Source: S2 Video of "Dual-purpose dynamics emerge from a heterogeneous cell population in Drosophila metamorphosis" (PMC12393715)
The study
The authors combine live imaging of Drosophila melanogaster pupae with computer simulations to ask how different cell types, including hemocytes and fat body cells, affect the movement and arrangement of larval muscle fragments (sarcolytes) during muscle remodeling.

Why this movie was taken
It is part of the description of the cells surrounding the muscle fragments. Fat body cells express turboRFP under the fat body driver Lsp2-GAL4 and appear white; muscle fragments and hemocytes are not shown in this single-channel, single-panel movie. The view is the abdomen of a live early pupa, imaged on an inverted confocal microscope with a 10x objective. The paper gives acquisition intervals of 3 or 6 min for its imaging in general; the interval for this movie is not stated. The clock at bottom right (h:min:s) is captioned as time after puparium formation and runs from 00:00:00 to 19:24:00 in this file. There is no scale bar in the frames.

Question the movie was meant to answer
How do the fat body cells look and behave in the abdomen during the early pupal stage, and does this change over time?

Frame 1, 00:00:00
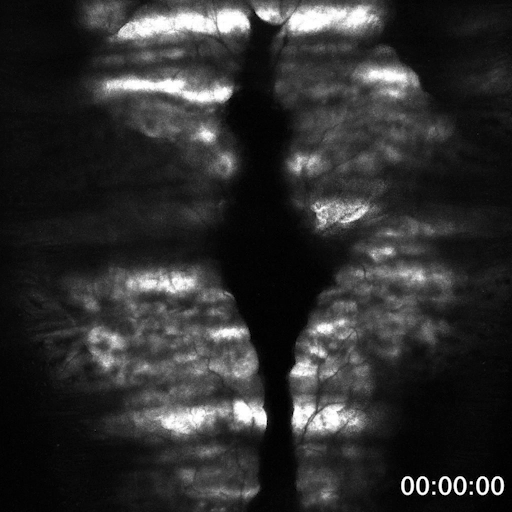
The larval fat body is still an attached tissue at puparium formation. Lsp2-GAL4-driven turboRFP marks broad, continuous lobes on both sides of the abdomen, with smooth edges facing an unlabelled midline gap and few cells that can be told apart. Thin dark branches crossing the lobes are probably tracheae, which supply this metabolically active tissue. The bright transverse bands probably reflect segmental folds and uneven optics through the new puparium, so I would not read them as differences in expression. The midline gap must hold something other than fat body, but this frame does not identify it.

Fat body cells are large, polyploid storage cells that fill with lipid, glycogen and protein during larval feeding and then sustain the non-feeding pupa. In other studies, ecdysone signalling and matrix metalloproteinases cut the matrix and adhesions holding them together, releasing rounded single cells into the hemolymph over roughly the first half day. Meanwhile, many larval muscles break into sarcolytes, which hemocytes engulf.

The experiment asks whether the fat body makes that change here, and when. Attached sheets would confine sarcolytes differently from a crowd of loose, mobile cells. No dissociation is evident yet, and one frame cannot show movement.

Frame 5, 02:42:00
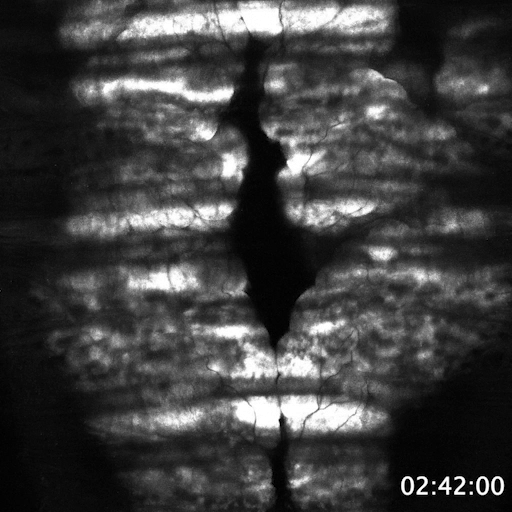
The fat body is spreading as attached tissue, not yet coming apart. Its two lobes advance toward the midline gradually. In the posterior abdomen they first touch at about 2 h and now abut along a thin seam, while a diamond-shaped unlabelled gap persists further forward. Fat body also comes into view in a mid-abdominal area on one side that was nearly empty, and the margins stay mostly smooth, with no rounded cells breaking free.

Hours of slow, coherent displacement suggest that lobes are being pressed against the body wall, probably by internal pressure or body shortening as the animal settles into the puparium. Some loosening of their matrix could help them spread, but this marker cannot show that. Added turboRFP might brighten the tissue but would not move its edges.

The bright bands hold position while lobe edges move past them, supporting the optical reading. Some dark branches also stay put, so these tracheae may lie over the fat body, along the body wall, rather than within it.

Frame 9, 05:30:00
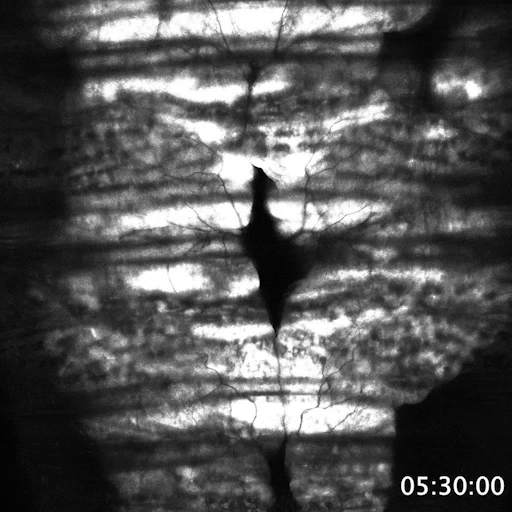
The fat body keeps spreading as cohesive tissue and has now closed most of the anterior midline gap. The opposing lobes narrow it steadily and make contact between about 4 and 5 h, leaving a shorter, narrower opening mid-abdomen. Their smooth, bulging margins advance together, which fits tissue being pushed by pressure or body shortening better than cells migrating individually. The squeeze is not uniform, since the most posterior gap stays open and even widens slightly.

As fat body fills in behind them, fine branches appear as stationary silhouettes on both sides of the midline. This strengthens the view that these tracheae lie between it and the body wall. Small dark patches emerge the same way anteriorly, and the darker mottling over the lateral fat body also keeps its pattern while the lobe edges slide. Both are therefore probably shadows of structures in the overlying wall or puparium, and the mottling should not be read as fat cells loosening.

The signal is brighter, from added turboRFP or closer apposition to the wall. No fat cell has visibly detached.

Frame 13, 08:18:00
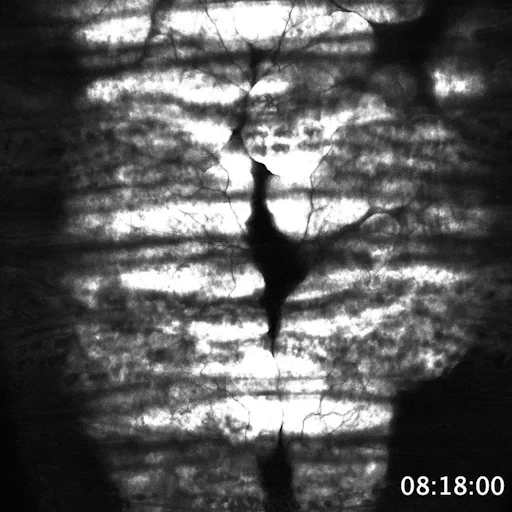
The fat body has stopped closing the midline and is starting to open along its seams, though it remains attached tissue. The total opening shrinks until about 7 h and then grows slightly again. The mid-abdominal gap stays about as wide but extends posteriorly, a notch reopens in the anterior seam by about 8 h, and the posterior gap widens. On one side, the oblique cleft that has run from the gap since the start becomes better defined from about 7 h, with a rounded lobe edge beside it.

Weaker adhesion could let lobes shorten and round up, and in dissected animals fat body cells do begin to come apart between 8 and 10 h (PMC8464599). The lateral margins give no clear support for retraction, however: fat body grows dimmer along one flank only, while the other margin does not draw in consistently. Falling internal pressure, or the body shrinking from the puparium, could equally pull the lobes apart, and this marker cannot separate these causes.

The lateral mottling keeps the same stationary pattern and says nothing about the cells. No fat cell has visibly detached, so any loosening so far is between lobes.

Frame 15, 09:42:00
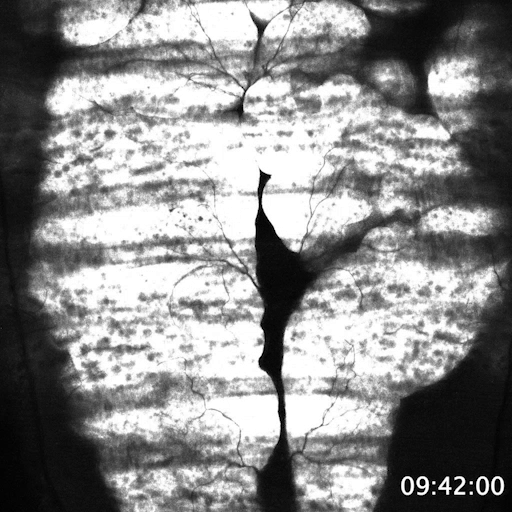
The fat body is still attached but rearranging. Its lobes close the anterior seam and narrow the front of the mid-abdominal gap, while the posterior seam parts until that gap joins the most posterior one. Because opposite movements occur along one midline, a shift of tissue or fluid along the body fits better than general retraction.

Most of the visible change comes after 9 h, when signal and sharpness jump together: parts of the lateral fat body become about two to three times brighter while the unlabelled gap stays nearly as dark. Such a rapid change is unlikely to be new turboRFP alone. More likely the body wall or puparium shifted, improving the optical path, and the apparently wider lateral margins are partly optical too. Tracheal branches also shift and now converge near the midline at roughly segmental intervals, supporting real movement of the body wall or its tissues.

Small dark spots now stand out over the lateral fat body, but they sit where the blurred mottling was and have not followed the moving lobe edges. They are therefore probably shadows of structures in the puparium or body wall in front of the fat body, not nuclei or storage inclusions. No fat cell has visibly detached.

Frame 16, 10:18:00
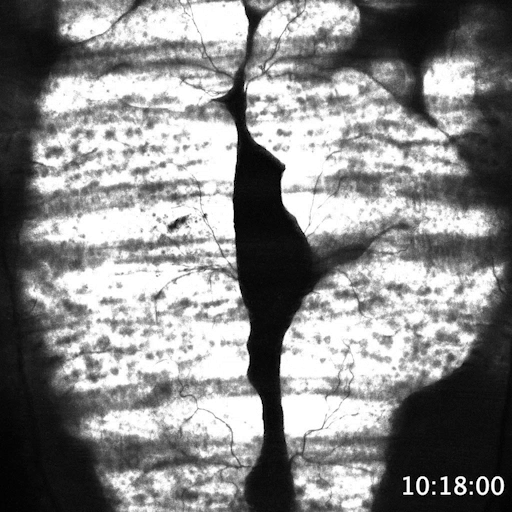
The fat body lobes now part along almost the whole midline within 36 minutes, about four times faster than the midline gap had closed on average. The anterior seam, closed in the previous frame, is now a wide opening continuous with the mid-abdominal and posterior gaps. The lobes separate cleanly, without strands or stray cells, so they were probably pressed together rather than bonded.

In the middle of the abdomen both lobes draw back by comparable amounts, whereas farther back one lobe does nearly all the moving. Tracheae on both sides shift outward with their lobe, and one outer margin also moves out, which indicates displacement rather than shrinkage. Mid-abdomen, the inner edges move farther than most of those tracheae, so the fat body probably also slides or deforms against its surroundings.

This sideways parting weakens my idea of a purely lengthwise shift. Redistributed hemolymph, muscle contraction or the prepupal gas bubble could drive it, but none is labelled. The lateral spots do not move with either lobe, as expected if they lie in front of the fat body. No fat cell has visibly detached.

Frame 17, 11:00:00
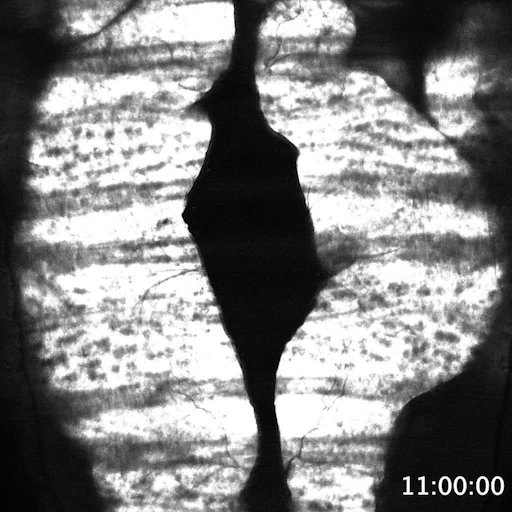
The fat body lobes keep parting, mostly in the middle of the abdomen, where the opening has roughly doubled in width while its posterior neck barely changes. One lobe now retreats at least twice as far as the other. Its inner edge shifts much more than its outer margin, so it must be sliding under the wall, compressing or thickening out of view rather than moving as one block. A notch in its anterior edge deepens, whereas the cleft in the opposite lobe becomes shorter. The edges stay sharp and no fat cell has visibly detached, so this still looks like deformation of connected tissue.

A local push from inside the abdomen fits this better than retraction everywhere. In other work a large air bubble appears in the abdomen shortly before pupal ecdysis (PMC8331185), so an enlarging bubble is a good candidate, though pooled hemolymph could do the same and neither is labelled. Some tracheal silhouettes disappear where the bright fat body behind them has gone. Others fade where fat body remains, so those branches have probably moved or left focus. In other studies head eversion comes at about 12 h (PMC4855724), so these may be preparatory shifts.

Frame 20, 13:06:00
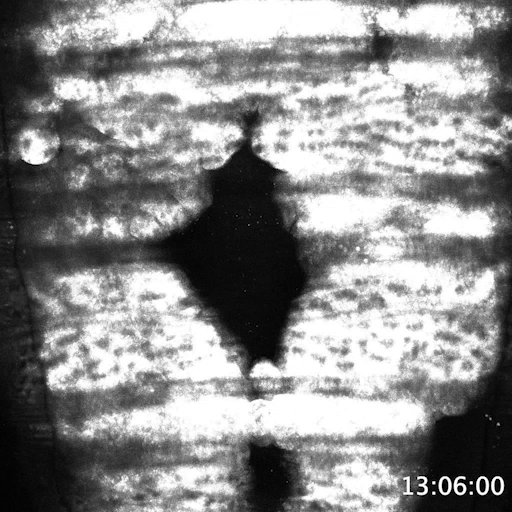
The fat body shows its first clear breakdown into free units, in an abrupt rearrangement between 12:24 and 13:06. Until then the lobes moved as sheets: the mid-abdominal opening reached its greatest size at about 11:42 to 12:24 while its anterior end closed. By 13:06 it has lost over 40% of that area, as fat body fills its anterior part and seals its posterior neck. A round body lies apart at one lateral margin and another bulges into the neck; both are probably large fat cells freed or nearly so. Much of that flank's lobe is suddenly dim and grainy, with a row of cell-sized patches, but much of the posterior fat body still looks cohesive. The dark band crossing this flank is a standing shadow, not a tear.

The timing fits pupal ecdysis. In other work an abdominal air bubble is expelled into the puparium and one-sided abdominal contractions then drive hemolymph forward to evert the head (PMC8331185). Pressure may thus be dispersing tissue already loosened by proteases. Bubble, muscles and head are not visible here.

Fine specks appear in the gap from about 11:42, before the break, and could be fat-cell debris or hemocytes carrying it. Dark spots on the isolated body coincide with the stationary shadows, so they do not identify its contents.

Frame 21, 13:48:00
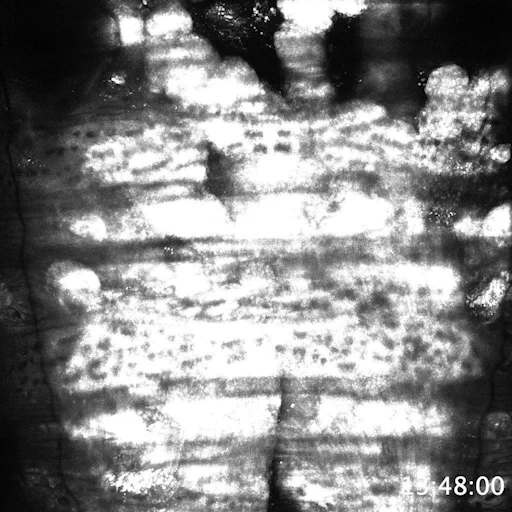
The fat body has been redistributed wholesale within 42 minutes, closing the mid-abdominal opening and narrowing the posterior gap to a slit, while the anterior abdomen loses its continuous cover. There, separate columns and bulging clusters now border dark spaces holding bright specks. One lateral margin has drawn far inward, and rounded, cell-sized bodies stand along both margins, so tissue is loosening at its edges, though the central fat body still looks packed together.

This speed fits bulk displacement better than cell migration or matrix digestion alone. Probably the movements of pupal ecdysis are responsible, with proteolysis having already weakened adhesion. In other work the abdominal air bubble is expelled first, and head eversion then compresses the abdomen and shifts it backward (PMC8331185, PMC4855724). Loss of the bubble would explain the sudden closure of the opening, and a backward shift the new dark spaces in front. Neither the bubble nor the head is visible, and the direction of flow cannot be traced between these frames.

The transverse bands and lateral spots keep their places over this rearranged tissue, and some spots now show over dim areas the fat body has left. They therefore most likely lie in the puparium, which does not move with the animal.

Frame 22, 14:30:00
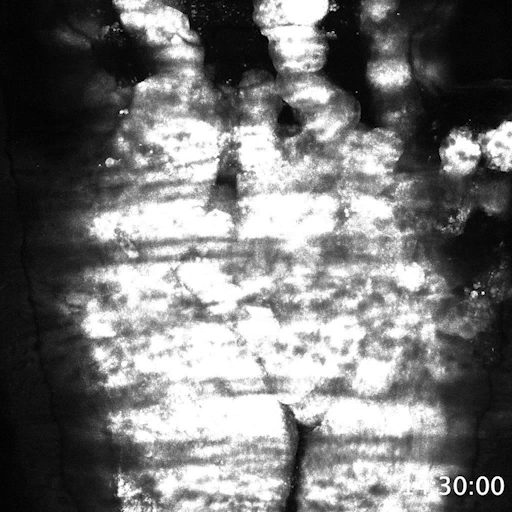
The fat body keeps loosening at its front edge while the rest stays packed. Anteriorly it now forms three forward-reaching strands split by dark, probably fluid-filled spaces. The middle strand is a chain of rounded bulges, as if units that are still attached are rounding up. On one flank the cluster seen before has gone, and two round bodies stand in dark space, apart from the main mass.

The rounded body on the opposite margin is no longer distinct and that margin lies further in, so breakup is not advancing steadily from both edges. In the posterior abdomen the slit widens, and a rounded lobe end bulges into its front, so adjoining tissue is still deforming. Continued hemolymph movement probably reshapes fat body whose adhesion is weakening.

At least some dark spots on the round bodies fall where the stationary puparial shadows lie, so they cannot tell whether each body is one cell or a small clump. Without a scale, that stays open.

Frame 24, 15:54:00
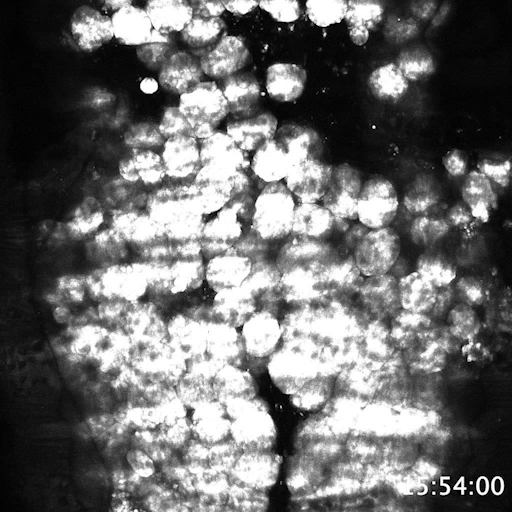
The fat body is now dissociating into individual cells, starting anteriorly and spreading toward the posterior abdomen. The anterior strands have broken into rounded units by 15:12, and by 15:54 much of the anterior half is a loose pile of similar-sized spheres, some isolated in the dark, probably hemolymph-filled space. Farther back, rounded outlines emerge within the packed tissue and along the posterior midline gap, but much of it remains crowded, perhaps still adherent.

Smooth, rounded cells appearing inside the mass fit loss of matrix and adhesion, letting cortical tension round each cell, better than tearing alone. Hemolymph flow or the cells' own movement could then separate them. In other work MMP1 cleaves the cadherin junctions and MMP2 the basement membrane (PMC8464599), but protease action is not shown here.

The repeated size of the spheres makes single cells likelier than clumps. Many of the dark spots, especially over the posterior tissue, still match the stationary shadows, so only some can be inclusions or nuclei inside the cells. A much smaller bright sphere may be a fat-cell fragment.

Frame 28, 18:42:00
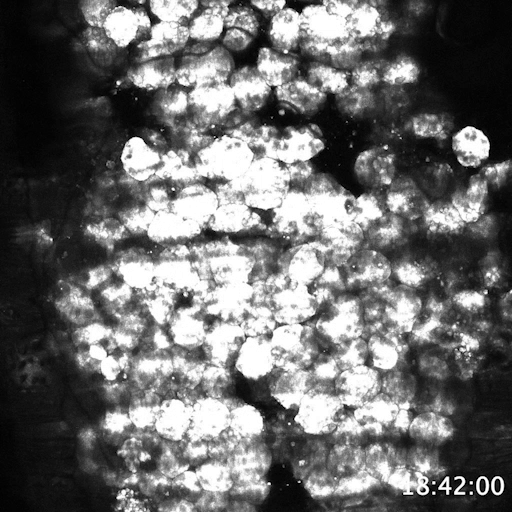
The fat body has now dissociated across most of the visible abdomen, and the freed cells form a crowded, slowly rearranging population. Round outlines spread backward through tissue that was packed at 15:54, until cell-sized units flank the posterior gap. Anteriorly, cells gradually fill much of the dark, probably hemolymph-filled space, some still standing alone. The posterior gap widens until 17:18, then bends and is partly bridged by dimmer fat cells.

Dissociation does not make all cells equally mobile. The bright cell at the mouth of the posterior gap, if it is the same one throughout, ends up less than one cell diameter from its start after nearly three hours, while anterior neighbours change repeatedly. Crowding probably holds back the posterior cells. In slightly older pupae, freed fat cells swim by actomyosin waves, averaging 2.3 µm/min in the abdomen, and blocking myosin cuts their speed by at least half (PMC12148041). Active swimming is thus a likely cause of the reshuffling, but sampling every 42 minutes cannot separate it from hemolymph flow or body movement.

Several cells become lobed or elongated, so they are deformable, whether squeezed by neighbours or contracting. Some of the dark spots over them are still stationary shadows, so they are poor evidence for storage inclusions.

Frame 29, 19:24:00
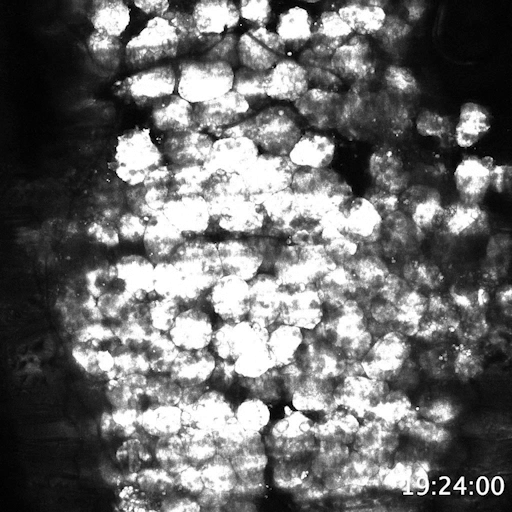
The fat body is now a crowded population of separate cells that keeps reshuffling without any large directed shift. Anteriorly, fat cells take up more of the probable hemolymph space, narrowing the dark pocket on one side. Posteriorly, the midline gap shrinks to a slit as tissue on both sides closes in. A tight group of bright cells now sits near that gap's former mouth, so the single bright cell seen there can no longer be followed with confidence. It may still be held in the crowd, or neighbours may have joined or replaced it.

Cell shape gives new evidence. A fat cell standing nearly alone at one lateral margin has an indented, waisted outline. On the opposite flank, where a smooth, tapered cell stood 42 minutes earlier, a fat cell now has a ragged edge with small projections. With no labelled neighbours pressing on much of these outlines, active cortical contraction or blebbing becomes likelier than squeezing. Unlabelled hemocytes or sarcolytes could still be deforming them, and movement during the scan could roughen an edge.

Across the movie, fat body thus changes from cohesive moving lobes to deformable single cells, probably giving sarcolytes shifting, crowded surroundings; their motion is not shown.

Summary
The larval fat body stores reserves for the non-feeding pupa and changes here from attached tissue into separate cells. From 0 to about 5:30, its lobes spread coherently and close much of the midline gap, probably pushed by internal pressure or body shortening. After small rearrangements along the seams, the lobes part rapidly between 9:42 and 11:42, but no cell visibly detaches. Between 12:24 and 13:48 the tissue is abruptly redistributed. The midline opening closes, anterior cover is lost and the first rounded units stand apart. This plausibly reflects pupal ecdysis, when in other work an abdominal air bubble is expelled and contractions evert the head (PMC8331185). At 14:30 bulging anterior strands remain. By 15:54 they have become loose spheres, and by 18:42 rounded cells occupy most of the abdomen, then keep reshuffling to 19:24. In other work MMPs free these cells (PMC8464599). Force probably helps disperse tissue whose adhesion is already weakening, but neither adhesion nor force is measured here.

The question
The movie answers clearly that fat body appearance and behaviour change over time. At 00:00, 08:18 and 11:00 the fat body forms cohesive, smooth-edged lobes that spread, meet and part as tissue. At 14:30 it is in transition, with bulging anterior strands and a packed posterior mass. At 19:24 it is a dense crowd of large, rounded or deformed cells that rearrange locally. The transverse bands and many small dark spots stay fixed while the tissue moves beneath them, so they probably belong to the puparium and say nothing about the cells.

It answers only partly how the cells move. Freed fat cells swim actively in slightly older pupae (PMC12148041), but sampling and the single view do not separate that from hemolymph flow or body movement here, and there is no scale for size or speed. One animal cannot establish typical timing, and effects on sarcolytes are not shown.

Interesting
1. The lobes part cleanly from 9:42 to 11:42, before visible dissociation, and the opening closes again by 13:48. An abdominal air bubble that grows and is then expelled would explain both steps. I am confident of the movement, not its cause. Brightfield imaging of the bubble, hemolymph tracers and muscle silencing would test it.

2. Rounded cells resolve anteriorly first, then posteriorly (14:30 to 18:42). Anterior cells may lose adhesion earlier, or flow and swimming may simply disperse them sooner while posterior crowding hides detachment. The order is fairly certain, although depth could bias it. Imaging tagged collagen IV and E-cadherin, with and without fat body *Mmp2* knockdown, would separate these.

3. Bright specks appear in the gap from about 11:42, before clear breakup, and persist in dark spaces at 14:30. They could be fat-cell fragments or hemocytes carrying turboRFP, which would mean fat cells shed material early. Their presence is fairly certain, their identity unknown. Two-colour imaging with a hemocyte marker, then hemocyte ablation, would test this.

